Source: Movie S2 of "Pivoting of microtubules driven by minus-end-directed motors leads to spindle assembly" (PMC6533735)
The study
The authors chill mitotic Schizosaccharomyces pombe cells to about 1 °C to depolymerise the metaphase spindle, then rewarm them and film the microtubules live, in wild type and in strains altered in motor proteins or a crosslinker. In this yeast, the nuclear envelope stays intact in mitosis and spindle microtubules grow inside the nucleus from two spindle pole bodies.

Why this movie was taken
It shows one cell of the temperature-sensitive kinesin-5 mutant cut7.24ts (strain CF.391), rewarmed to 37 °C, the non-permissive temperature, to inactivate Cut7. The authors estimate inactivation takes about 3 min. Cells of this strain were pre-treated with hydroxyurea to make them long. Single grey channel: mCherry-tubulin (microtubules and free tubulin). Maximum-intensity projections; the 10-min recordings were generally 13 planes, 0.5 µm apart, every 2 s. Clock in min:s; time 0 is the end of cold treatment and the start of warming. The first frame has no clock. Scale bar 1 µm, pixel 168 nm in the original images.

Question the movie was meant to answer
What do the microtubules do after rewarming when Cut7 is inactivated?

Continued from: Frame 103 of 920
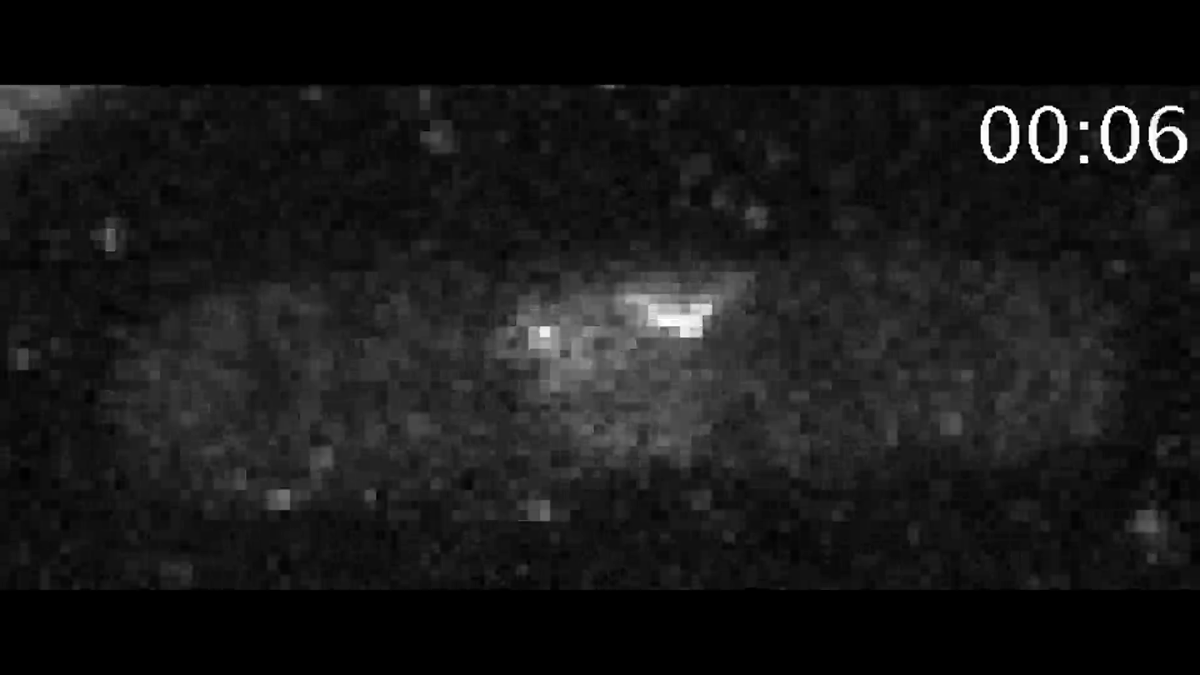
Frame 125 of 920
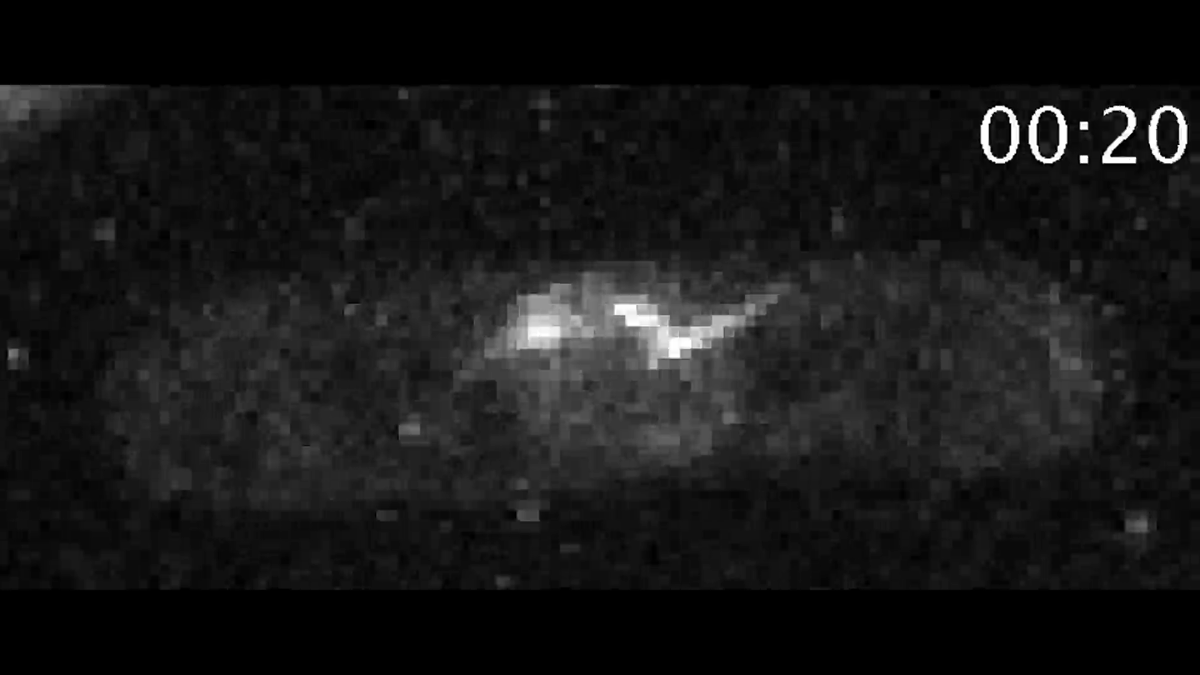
Both probable spindle pole bodies are now assembling microtubules, but they still lack a stable joint spindle. At the more active site, mCherry-tubulin resolves from a bar into two arms meeting at a bent junction, which supports separate microtubules or bundles diverging from one pole. One arm, about 1 µm long, points back toward the other site. The other lengthens to roughly 2 µm and passes beyond the tubulin-rich nucleus. It could be an astral microtubule from the pole's cytoplasmic face, or a nuclear one pushing out the envelope. The other pole's focus has brightened and broadened, so it no longer lags so far behind, and a faint outward streak about 1 µm long comes and goes there, perhaps its own astral microtubule.

At 00:14 a weak band spans the gap, then fades to haze. Opposing microtubules may have briefly met, though overlap cannot be distinguished from projection. The poles stay about 2 µm apart, and Cut7 should still be mostly active at 20 s, so neither the splayed arms nor the unstable bridge can be blamed on its loss.

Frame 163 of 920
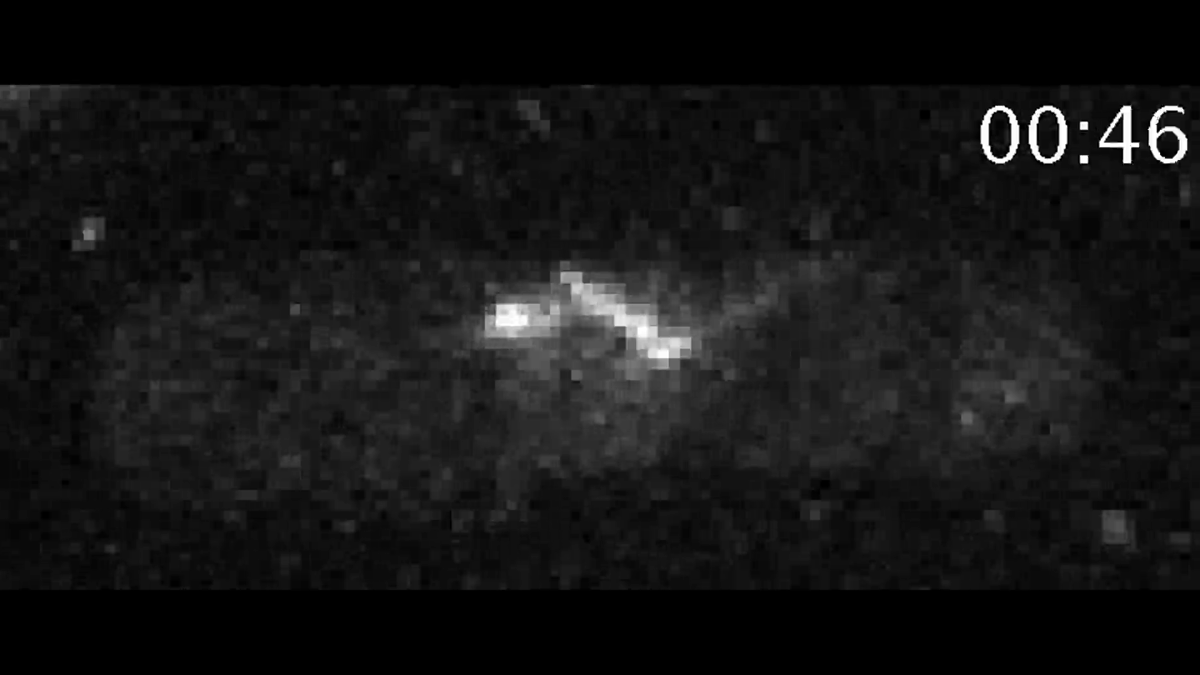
The pole with two arms has roughly doubled its inward bundle, from about 1 to 2 µm in 26 s, while the bundle swings about the pole. Growth at a little over 2 µm/min matches rates measured for single nuclear microtubules in this yeast, which also pivot freely about their poles [PMC4863148]. The straight bundle turns by about 20° away from the other pole, so its tip reaches the nuclear edge instead. That pole remains a compact mCherry-tubulin focus with a short arm pointing toward the bundle's tip. By 00:46 the two nearly meet at an angle of about 130°. Opposing microtubules may touch there, but a crooked contact is not a stable antiparallel midzone.

The outward arm reaches nearly 3 µm around 00:34–00:40, then fades to a trace at 00:46 while the inward bundle stays bright, suggesting depolymerisation, though tilting out of focus is possible. Its passage beyond a still-rounded nuclear pool favours a cytoplasmic astral microtubule over one pushing out the envelope.

Pole spacing fluctuates around 2.5 µm, without clear sliding or collapse. Cut7 should still be partly active, so this poor alignment cannot yet be assigned to its loss.

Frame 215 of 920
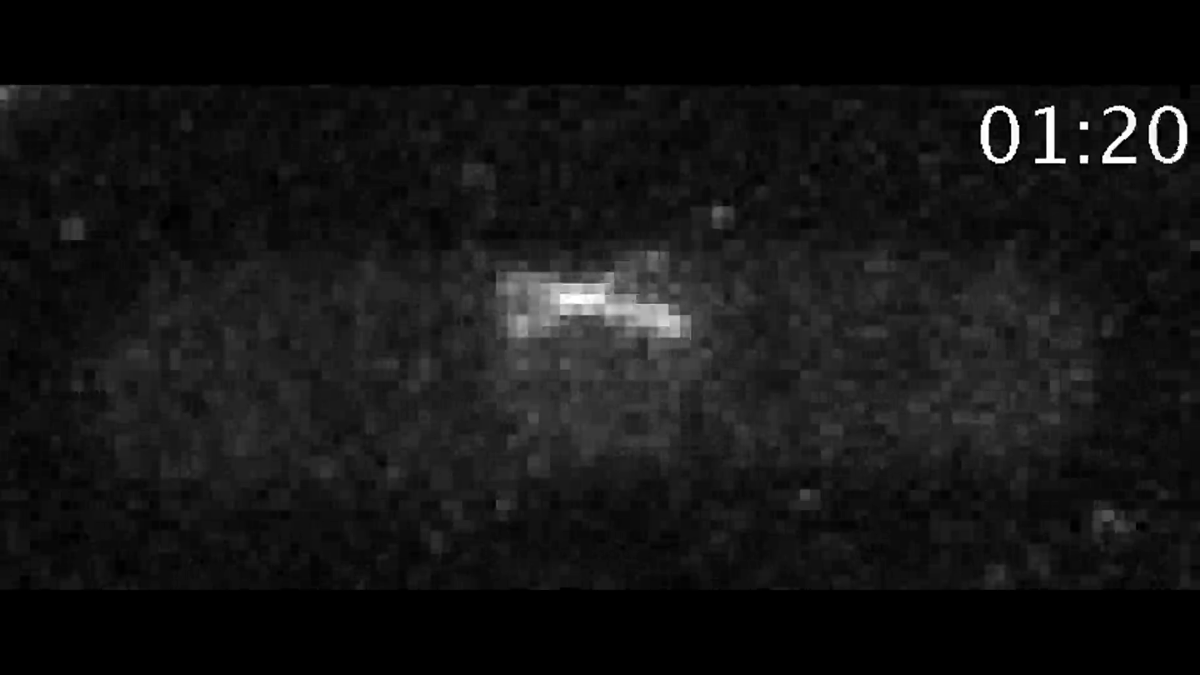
The two poles' microtubules have joined into a probable bipolar spindle, and the joined bundles have rotated toward one line. By 00:58 they form a continuous bent arch whose apex becomes the brightest part by 01:02. The angle between its limbs, still about 130° until 01:14, opens to roughly 140–150° by 01:20 as the longer limb swings back. Brightening where the bundles meet is what antiparallel overlap would give, though projection could add to it. Crosslinking, probably by Ase1, and minus-end-directed movement by kinesin-14s or Cut7 itself could zip the bundles into line.

The compact focus at the opposite pole meanwhile gives way to a fainter, splayed end, forked at 01:20. From about 00:58 to 01:14 a strand near 1 µm long points outward from it, perhaps an astral microtubule, and from about 01:05 a faint strand leaves the far side of the arch, as if one or a few microtubules overshoot the overlap. The first pole's astral arm is under 1 µm long at 00:52, then gone, supporting depolymerisation.

The ends of the arch stay about 2.5–3 µm apart, so alignment came without clear sliding. Cut7 should retain some activity at 80 s; the test is whether this bridge survives its loss.

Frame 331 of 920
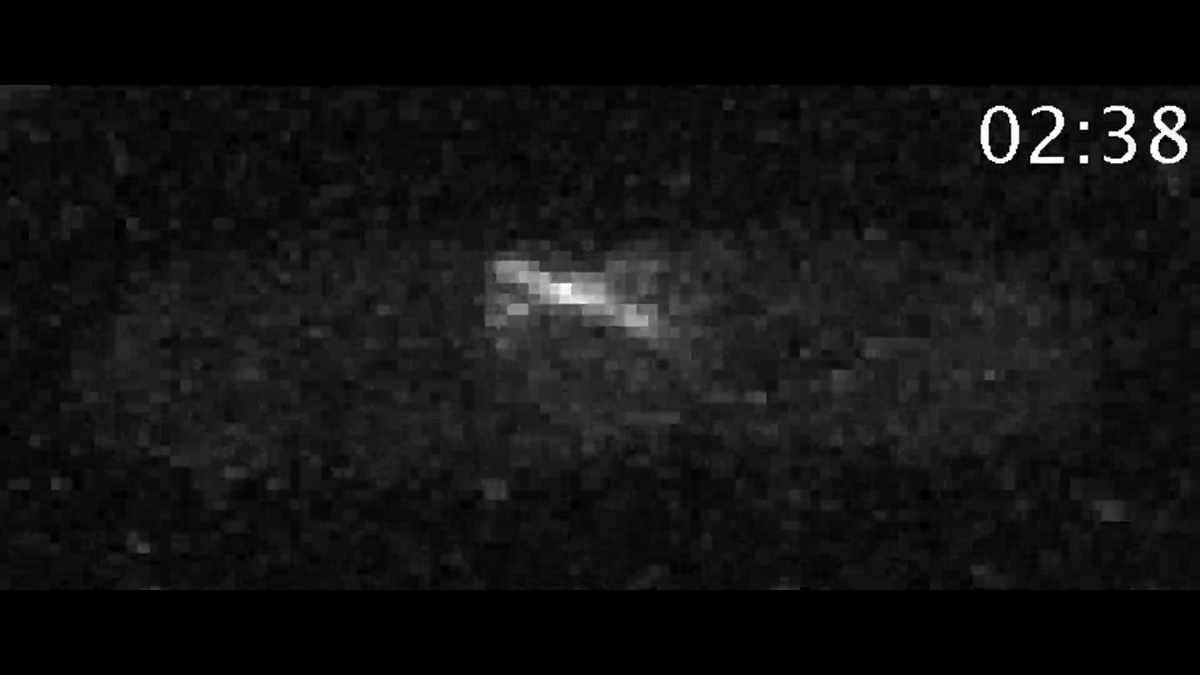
The nucleus first tightens its bent bridge into one spindle-like bundle, then partly loosens it. By 01:46 the forked end has zipped up and mCherry-tubulin forms a nearly straight, fairly uniform bar, which supports microtubules from the two poles aligning side by side, probably through crosslinking by Ase1 and minus-end-directed motors.

From 01:58 the outer parts fade. At 02:26 a core under 1 µm long dominates, and at 02:38 a straighter, oblique bundle crosses the nucleus, with a renewed fork at one end and a faint side arm at the other. The bright centre fits overlap. The side arms may be microtubules that are unbundled or overshooting. The new slant may reflect a switch between fork arms as much as rotation of the whole spindle.

Overall length dips slightly and recovers within about 2–3 µm, so the short core does not establish pole collapse, and no sustained elongation appears. Cut7 is probably nearly inactive by now, yet the bridge persists; whether it survives full loss remains open.

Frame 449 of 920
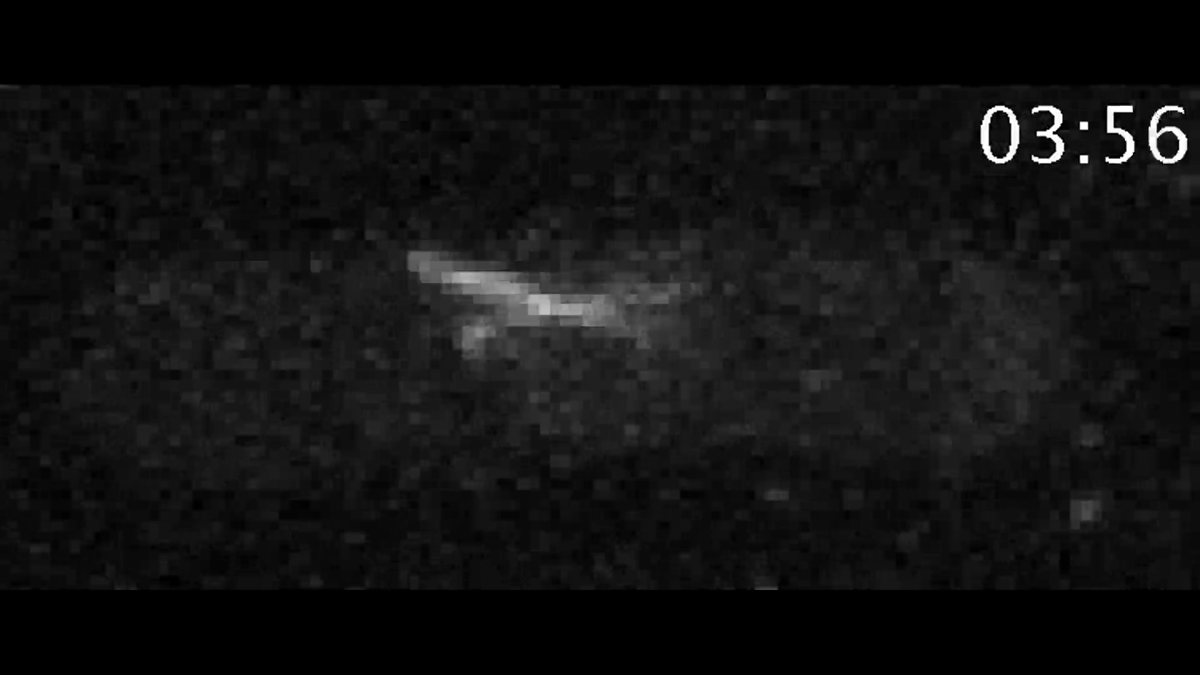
The array is turning from one bar into an X: two bundles cross at a short, bright core and run past one another. By 03:02 arms splay at both ends, and from 03:16 two clearly diverge at one end. At the other end one bundle extends by a little over 1 µm across the 78 s, while the core hardly moves. By 03:56 that bundle projects past the rounded nuclear pool, beside a short side arm with a bright tip.

That side arm and one arm of the opposite fork stay close to where the two foci lay at 00:46, about 3 µm apart tip to tip, so they are the best candidates for the poles. Each line of the X then starts near one pole and continues straight through the core past the other. The long bundle would be plus ends overshooting the opposite pole, so its elongation would be polymerisation, not pole separation; it may be pushing out the envelope, although an astral microtubule is possible.

At nearly 4 min Cut7 should be inactive. In other work its loss lets kinesin-14s win and gives monopolar spindles [PMC7290485], but neither candidate site moves inward here. Losing Cut7's grip on the overlap could let the bundles splay and overshoot, though the movie does not report the cause, and the poles are unlabelled.

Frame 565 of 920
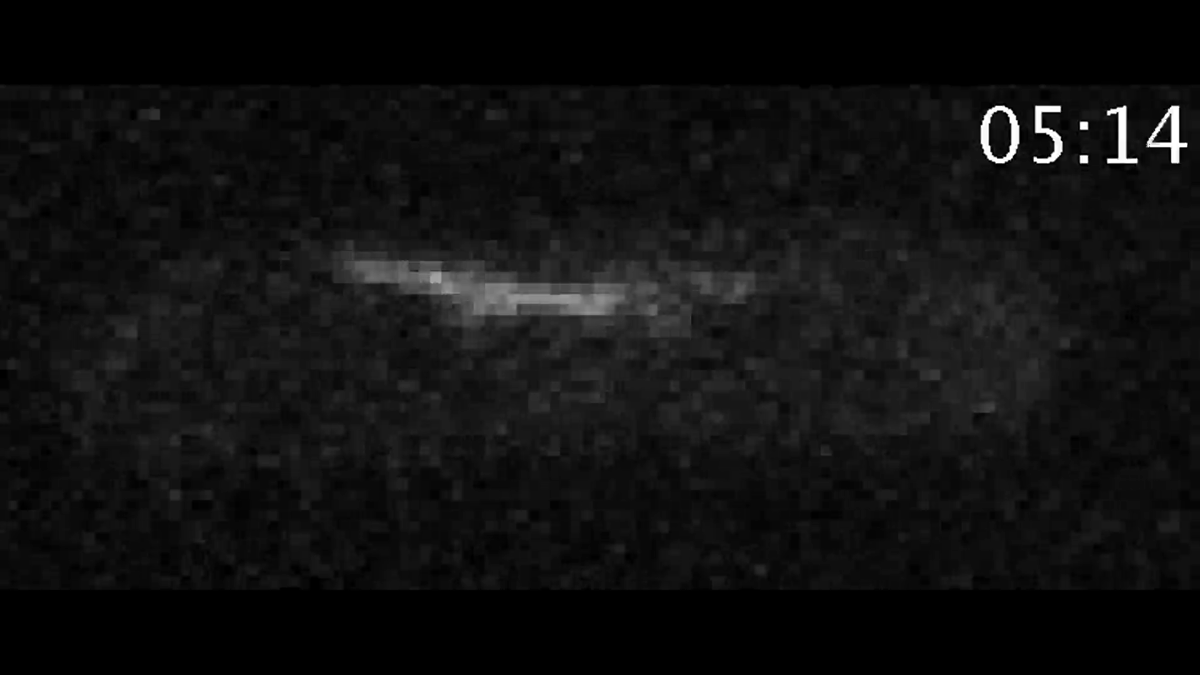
The microtubule array is lengthening from both sides of a lasting core and tidying up, but it is not recovering two focused ends. Over 78 s the long bundle's tip advances by about 1 µm, with a pause around 04:30. On the other side the fork's longer arm recovers by 04:22 and gains about 1.5 µm, its tip fluctuating, while its shorter arm moves outward by less than 0.5 µm. The bright-tipped side arm dims and draws close to the main bundle by about 05:00. As it does, the dense core lengthens from about 1 to over 2 µm, mostly toward where that arm lay. This suggests microtubules zipping alongside one another, probably by crosslinkers or minus-end-directed motors, though some may have depolymerised.

At over 5 min, Cut7 should be inactive, so bundling and elongation continue without it. The arms that grow most are the two that run on past the candidate poles, as expected of overshooting plus ends. The shorter arm and the side arm, which probably mark the poles, widen only slightly, from about 3.5 to 4 µm apart. A longer core could therefore be a longer overlap zone between poles that stay apart; without a pole marker this remains an inference.

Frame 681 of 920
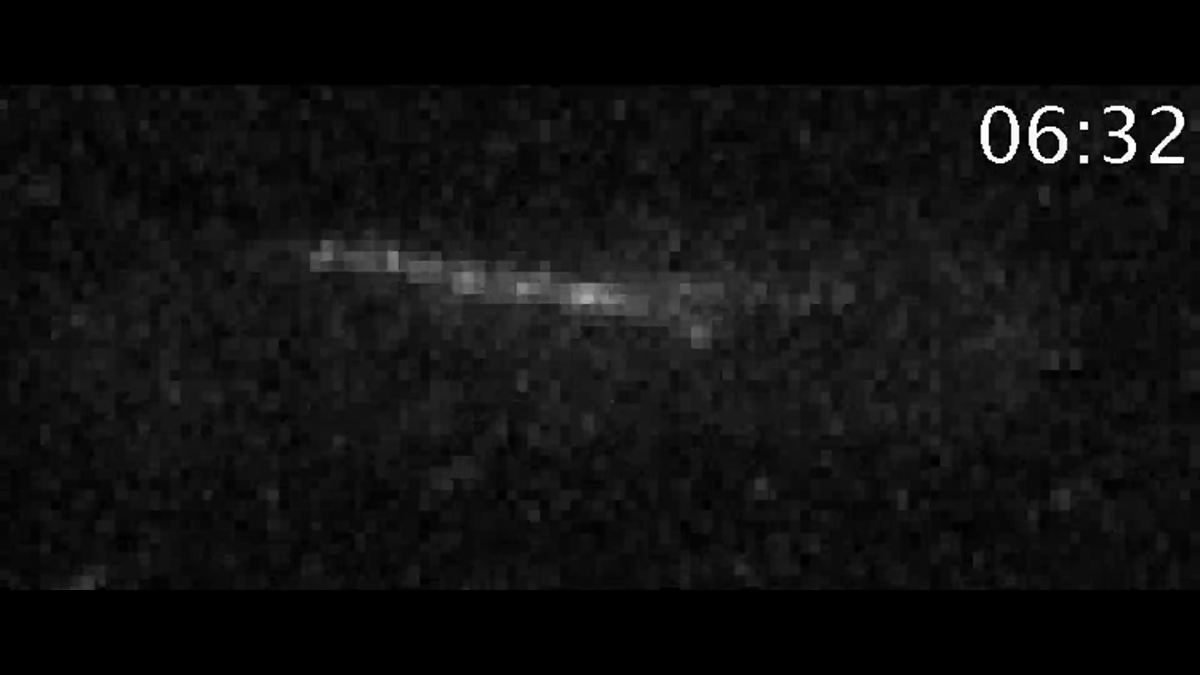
The array is still bundling its microtubules, but growth toward the long end has largely stalled. The long bundle's tip gains a few tenths of a micrometre by 05:40, then mostly fluctuates. A fainter, thinner strand past it around 05:52–06:04 could be one or a few microtubules that grew out and shrank back, or an astral microtubule. Over the same interval the bend in the core straightens into a single bar of about 5 µm. The short side arm is clear again at 05:52–06:04 and nearly gone by 06:32. It may have zipped in, as crosslinkers or minus-end-directed motors could do, or depolymerised.

The opposite end stays forked, its longer arm fading and returning as dynamic plus ends would. The side arm and the shorter fork arm have moved apart, from about 4 to nearly 5 µm tip to tip. If they mark the poles, a spindle is slowly elongating inside the overshooting bundles, but growth of the arms themselves could contribute. Around 05:50–06:05 a short separate bright speck appears on the far side of the nucleus, perhaps a stray microtubule.

More than 3 min after Cut7's estimated inactivation, a long aligned bundle therefore persists. Its total signal hardly falls as it lengthens, so the dimmer bar reflects spreading and bleaching more than polymer loss.

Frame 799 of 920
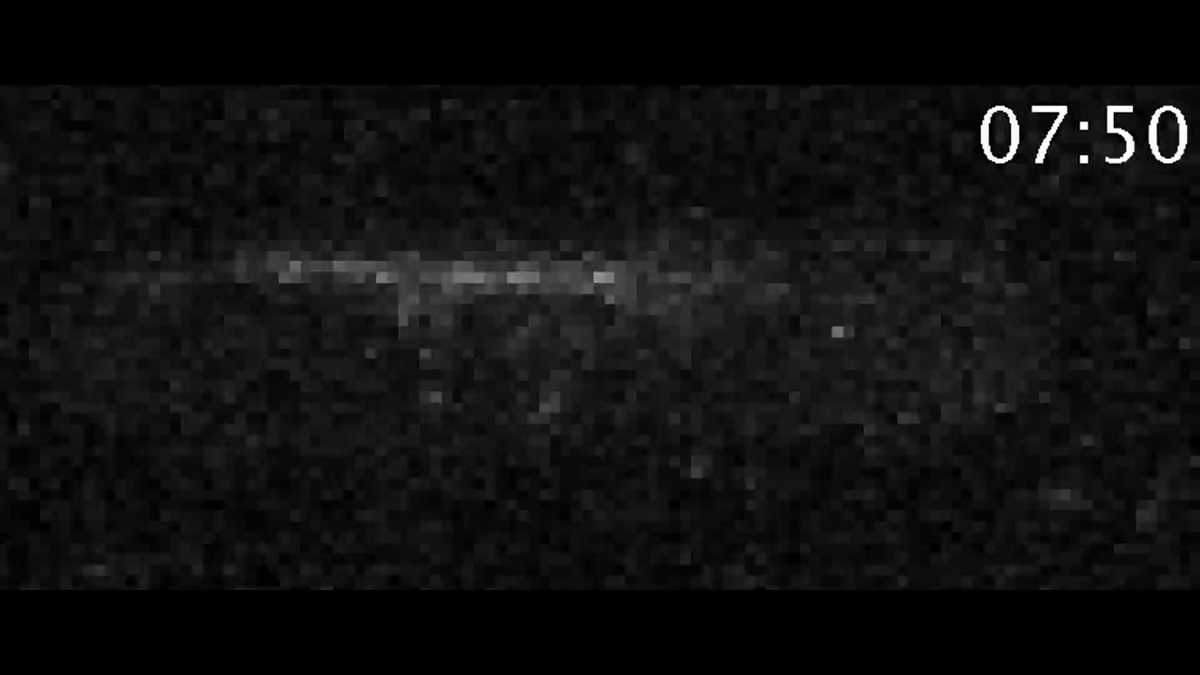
The array is still extending its long end without Cut7, and a side branch has become longer-lived. The main bundle's long tip advances by about 0.5 µm, then fluctuates. From about 07:12 a faint strand reaches roughly 1.5 µm farther along the cell and is still there at 07:50, probably one or a few microtubules growing out ahead, though an astral one is possible.

From 06:58 a branch under 1 µm long persists where the earlier side arm lay, drifting slowly outward along the cell. Its return favours a lasting site, probably a pole that keeps nucleating or holding microtubules, over random splaying. It and the shorter fork arm now lie about 5 µm apart tip to tip, slightly more than at 06:32. That argues against both poles having collapsed near the core and favours separated poles with microtubules overshooting each of them, although no pole marker confirms it.

The bar swings toward the cell's long axis, perhaps as growing ends meet the envelope or cortex. From about 07:24 a short bright speck or strand recurs on the far side of the nucleus, apart from the main array. More than 4 min after Cut7's estimated inactivation, crosslinking still holds the bundle together.

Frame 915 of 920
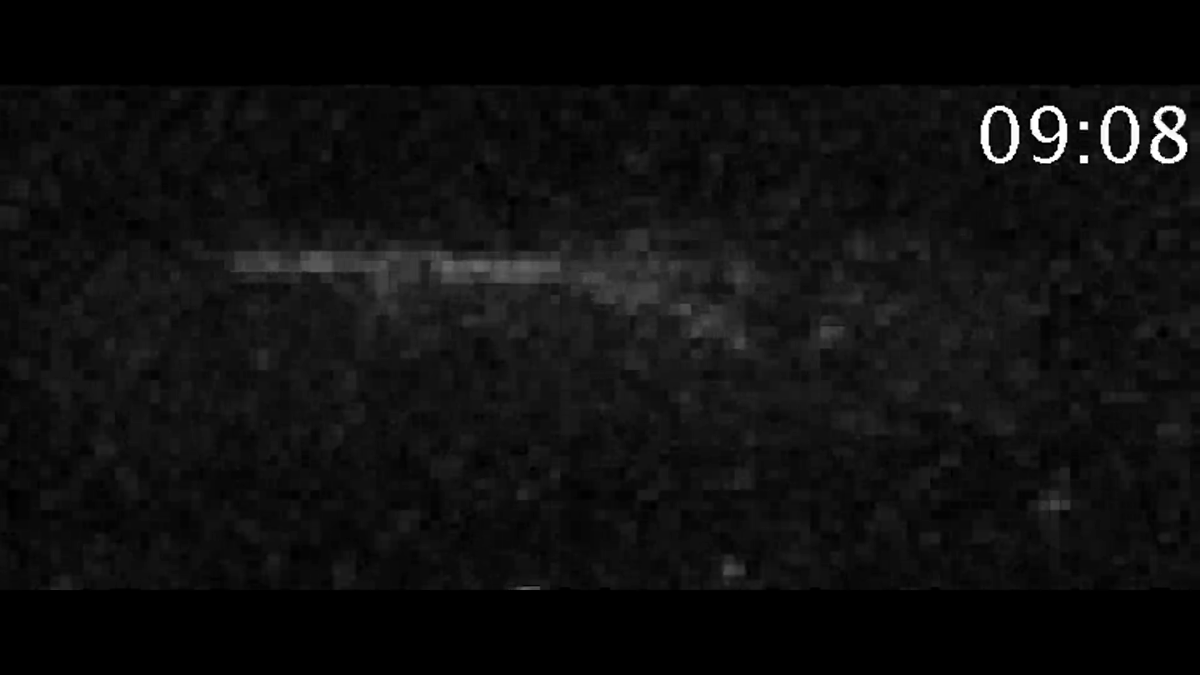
The array persists without Cut7, with slow changes at both ends rather than a burst of growth. The long tip advances by only a few tenths of a micrometre over 78 s. The faint strand ahead of it weakens after about 08:12 but lingers to roughly 08:50 before it is lost, as expected if a few microtubules shrank back by catastrophe, with bleaching adding to the loss. At the other end, the shorter fork arm extends by about 0.3 µm and by 08:42 forms a clear curved bundle, while its partner stays faint. The curve may come from its tip pressing on the nuclear envelope, which is not visible here.

By 09:08 the bright bar ends short of the fork, suggesting that the arms have partly unzipped or the core has lost polymer. The side branch weakens but remains, and its tip and the fork arm's tip are now about 6 µm apart, up from about 5.5 µm. If these sites mark poles, they are still separating slowly, by polymerisation pushing or by another motor such as kinesin-6 Klp9; growing arm tips could also account for part of the increase.

About 6 min after Cut7's estimated inactivation, long microtubule bundles therefore persist, while a focused bipolar spindle does not re-form. Pole positions remain inferred.

